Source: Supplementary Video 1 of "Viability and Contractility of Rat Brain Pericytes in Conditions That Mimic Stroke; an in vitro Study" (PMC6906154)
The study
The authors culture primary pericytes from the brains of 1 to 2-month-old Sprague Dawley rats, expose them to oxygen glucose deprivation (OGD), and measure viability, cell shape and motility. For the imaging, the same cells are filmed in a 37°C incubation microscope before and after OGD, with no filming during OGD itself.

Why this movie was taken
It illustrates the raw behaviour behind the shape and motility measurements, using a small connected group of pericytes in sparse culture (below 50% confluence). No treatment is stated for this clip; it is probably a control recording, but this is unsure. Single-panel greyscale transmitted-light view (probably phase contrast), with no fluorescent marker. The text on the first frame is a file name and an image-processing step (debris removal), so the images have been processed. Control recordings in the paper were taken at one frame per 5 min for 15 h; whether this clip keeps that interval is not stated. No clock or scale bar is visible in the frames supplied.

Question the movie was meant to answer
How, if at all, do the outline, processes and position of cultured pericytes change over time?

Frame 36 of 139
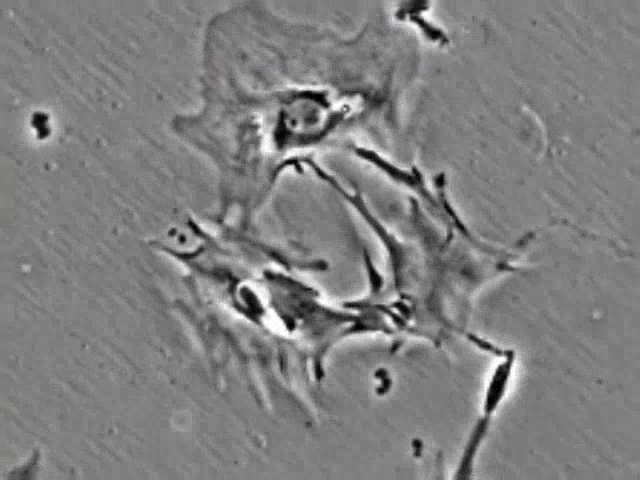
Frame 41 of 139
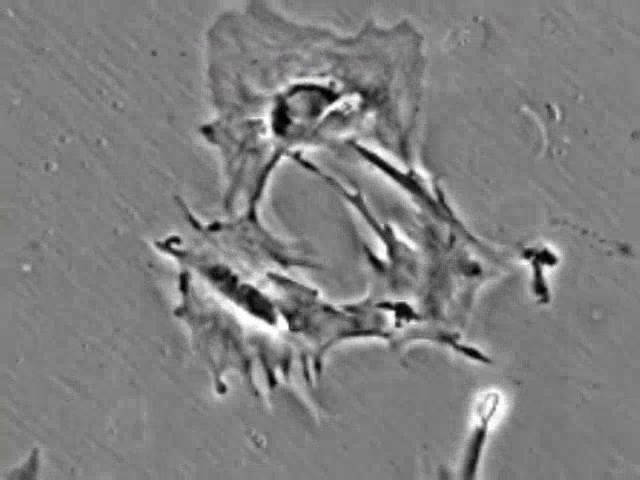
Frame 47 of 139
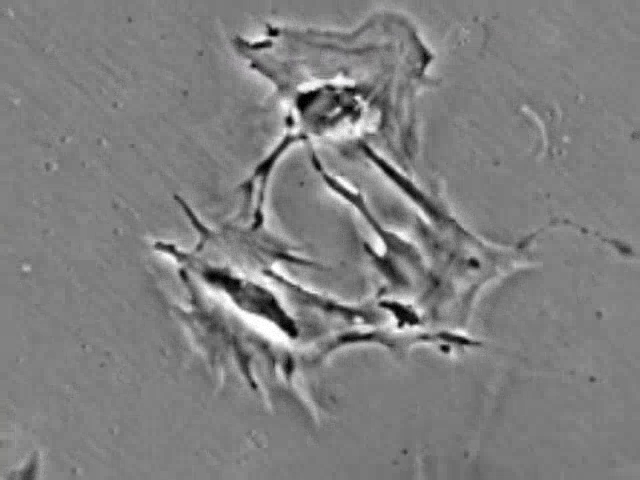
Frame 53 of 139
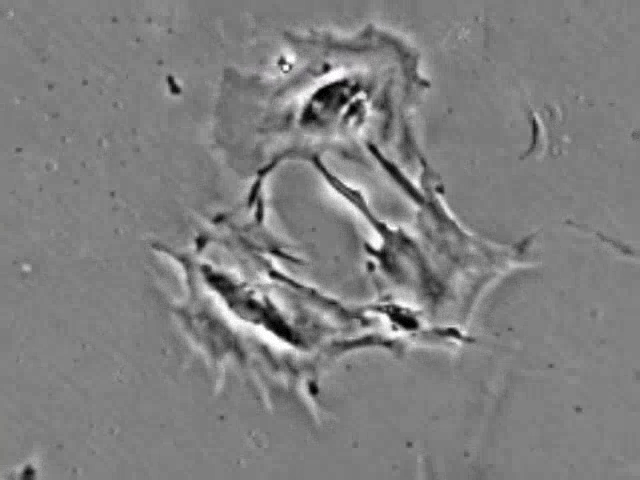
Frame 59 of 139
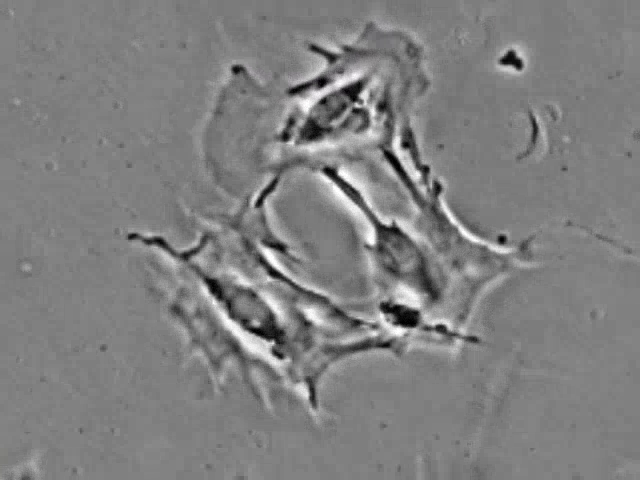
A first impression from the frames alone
Upper pericyte may cycle slowly between broad spreading and recoil. In the frames, the upper cell looks broad at about 36-40, 71-83 and 111-119. It is reduced or deeply notched at about 47, 91-95 and 131-139. Successive broad or reduced states are therefore roughly 35-45 frames apart. The notes treat these as separate local events. Together they could be a slow contraction-spreading cycle, for example a Rho/Rac feedback oscillator. That mechanism is inference. There are only about three cycles, and different flanks take part, so chance alternation is possible.

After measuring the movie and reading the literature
Cell recoils and respreads, without a regular beat
One cultured pericyte spreads and pulls back, but its traced area shows one abrupt recoil, a partial recovery and a final shrinkage, with no sign of the proposed repeating cycle.

The first reader saw the upper pericyte as alternately broad and reduced, about 35-45 frames apart, and suggested a slow oscillator. This is one cell in one movie. I traced its outline in 45 of 139 frames and checked the outlines by overlay.

The shape changes are real. The cell is broad at frames 35-41, then its left side narrows into strands and withdraws, and area falls by about 35% to its minimum at frame 47. Raw-pixel kymographs show the same collapse. The cell also shrinks in the last frames. So two of the three claimed reduced states are net losses, at every lower boundary I tried.

The third, at 91-95, is not a clear one. It is a notch in the left and upper left. Counting the whole outline, the cell is then 13% larger than in the 'broad' state at 71-83; leaving out the apron near its neighbours, it is 2% smaller, within tracing error. Area autocorrelation at lags 35-45 is negative at six of six boundaries, from -0.18 to -0.42, whereas a synthetic 40-frame cycle gives +0.55. The proposed cycle is therefore not supported. A period beyond about 70 frames cannot be tested in this record.

I first read the pattern as exchange of area between flanks. A further check went against that. Around a fixed point, left and right halves are anticorrelated (-0.78), but the nucleus moves right, and around the nucleus the correlation is -0.07. Compensation is not shown. What remains is asynchrony: advance and retraction occur together in 21 of 43 traced steps, and alone in 13 or 14.

A weaker pattern survives as a lead only. The upper-left edge peaks near frames 35, 72 and 107, with other timings at nearby angles and a family-wise P of 0.23.

The cause is untested. The recoil could be released adhesion, contraction or a pull by attached neighbours. Rho and Rac were not measured; local Rac-then-Rho sequences are known in other cells, and an excitable-actin model gives irregular repeated lamellipodia on a scale of minutes.

The behaviour is already in print. The source paper plots a single pericyte contraction-expansion excursion and cites this video as typical. The same group's methods paper, the nearest I opened, describes alternating extension and retraction and calls the changes apparently random. Only the negative test is added here.

Limits: unblinded tracing, uncertain borders at contacts, eye-read nucleus positions and no second movie.

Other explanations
1. Slow whole-cell Rho/Rac contraction-spreading oscillator at 35-45 frames: about 4%. For: windows picked by eye, two real net losses. Against: negative autocorrelation at 6 of 6 cut-offs, no clear net loss at 91-95. The mechanism needs GTPase sensors or ROCK inhibition, which cannot be run here.

2. Recurrent protrusion of the upper-left flank only, about every 35 frames: about 12%. For: peaks near 35, 72, 107; sector best period 35 frames, P=0.10; uncorrected P=0.01-0.03 at 140-160 degrees. Against: family-wise P=0.23, three peaks, fixed-centre geometry affected by drift of the nucleus, sector near zero by frame 139.

3. Longer whole-cell cycle (area best fit 88 frames): about 7%. Only about one and a half would fit in the record, so it cannot be tested.

4. Focus, drift or processing artefact: about 2% for the main recoil. Left-edge mark within 1 px through about frame 73; later matches too weak. Body contrast is steady after the first frames. Frame 38 carries processing speckle.

5. Pull or release by attached neighbours: not excluded, and compatible with the main explanation.

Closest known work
NEAREST: PMC6423175 (Henkel 2019, same group; passages opened). Same cell type and 5 min x 15 h imaging. It reports 'alternating periods of extension and retraction', sudden large area changes and 'fast, apparently random, changes due to extension/contraction'. Left as new here: only a negative periodicity test on one cell.

PMC6906154 (source, opened): Fig. 3D single contraction-expansion cycle; same kind, different cell.

PMC3914813 (passages opened): excitable-actin model in which randomly nucleated transient lamellipodia repeat regularly or irregularly. Its cycles last about 10-18 min, not hours, and not in pericytes.

PMC10724141 (passages opened): Rac then Rho activity in LOCAL protrusion-retraction cycles of A431 cells. Measures the proposed mechanism; this movie does not.

PMC7380942 (title/abstract only): Rac1/Rho oscillations at the front of migrating cells.

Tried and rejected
Flank compensation: suggested by fixed-centre anticorrelation, rejected as unproven after recentring on the nucleus and surrogate tests. '91-95 is larger than 71-83': holds only if the lower apron is included, so narrowed to 'no clear net loss'. Whole-frame phase correlation for drift failed; fixed marks used instead, reliable to about frame 73. Automatic segmentation was not attempted because thin lamellae are near background grey; hand outlines and raw-pixel kymographs were used. Area, area above y=150, perimeter, area/perimeter and three sectors gave no significant 35-45 frame period. Uncorrected P of 0.01-0.03 at 140-160 degrees lost on correction over angles. Tracing every 2-5 frames was interpolated; nucleus centres were read by eye at 24 frames.

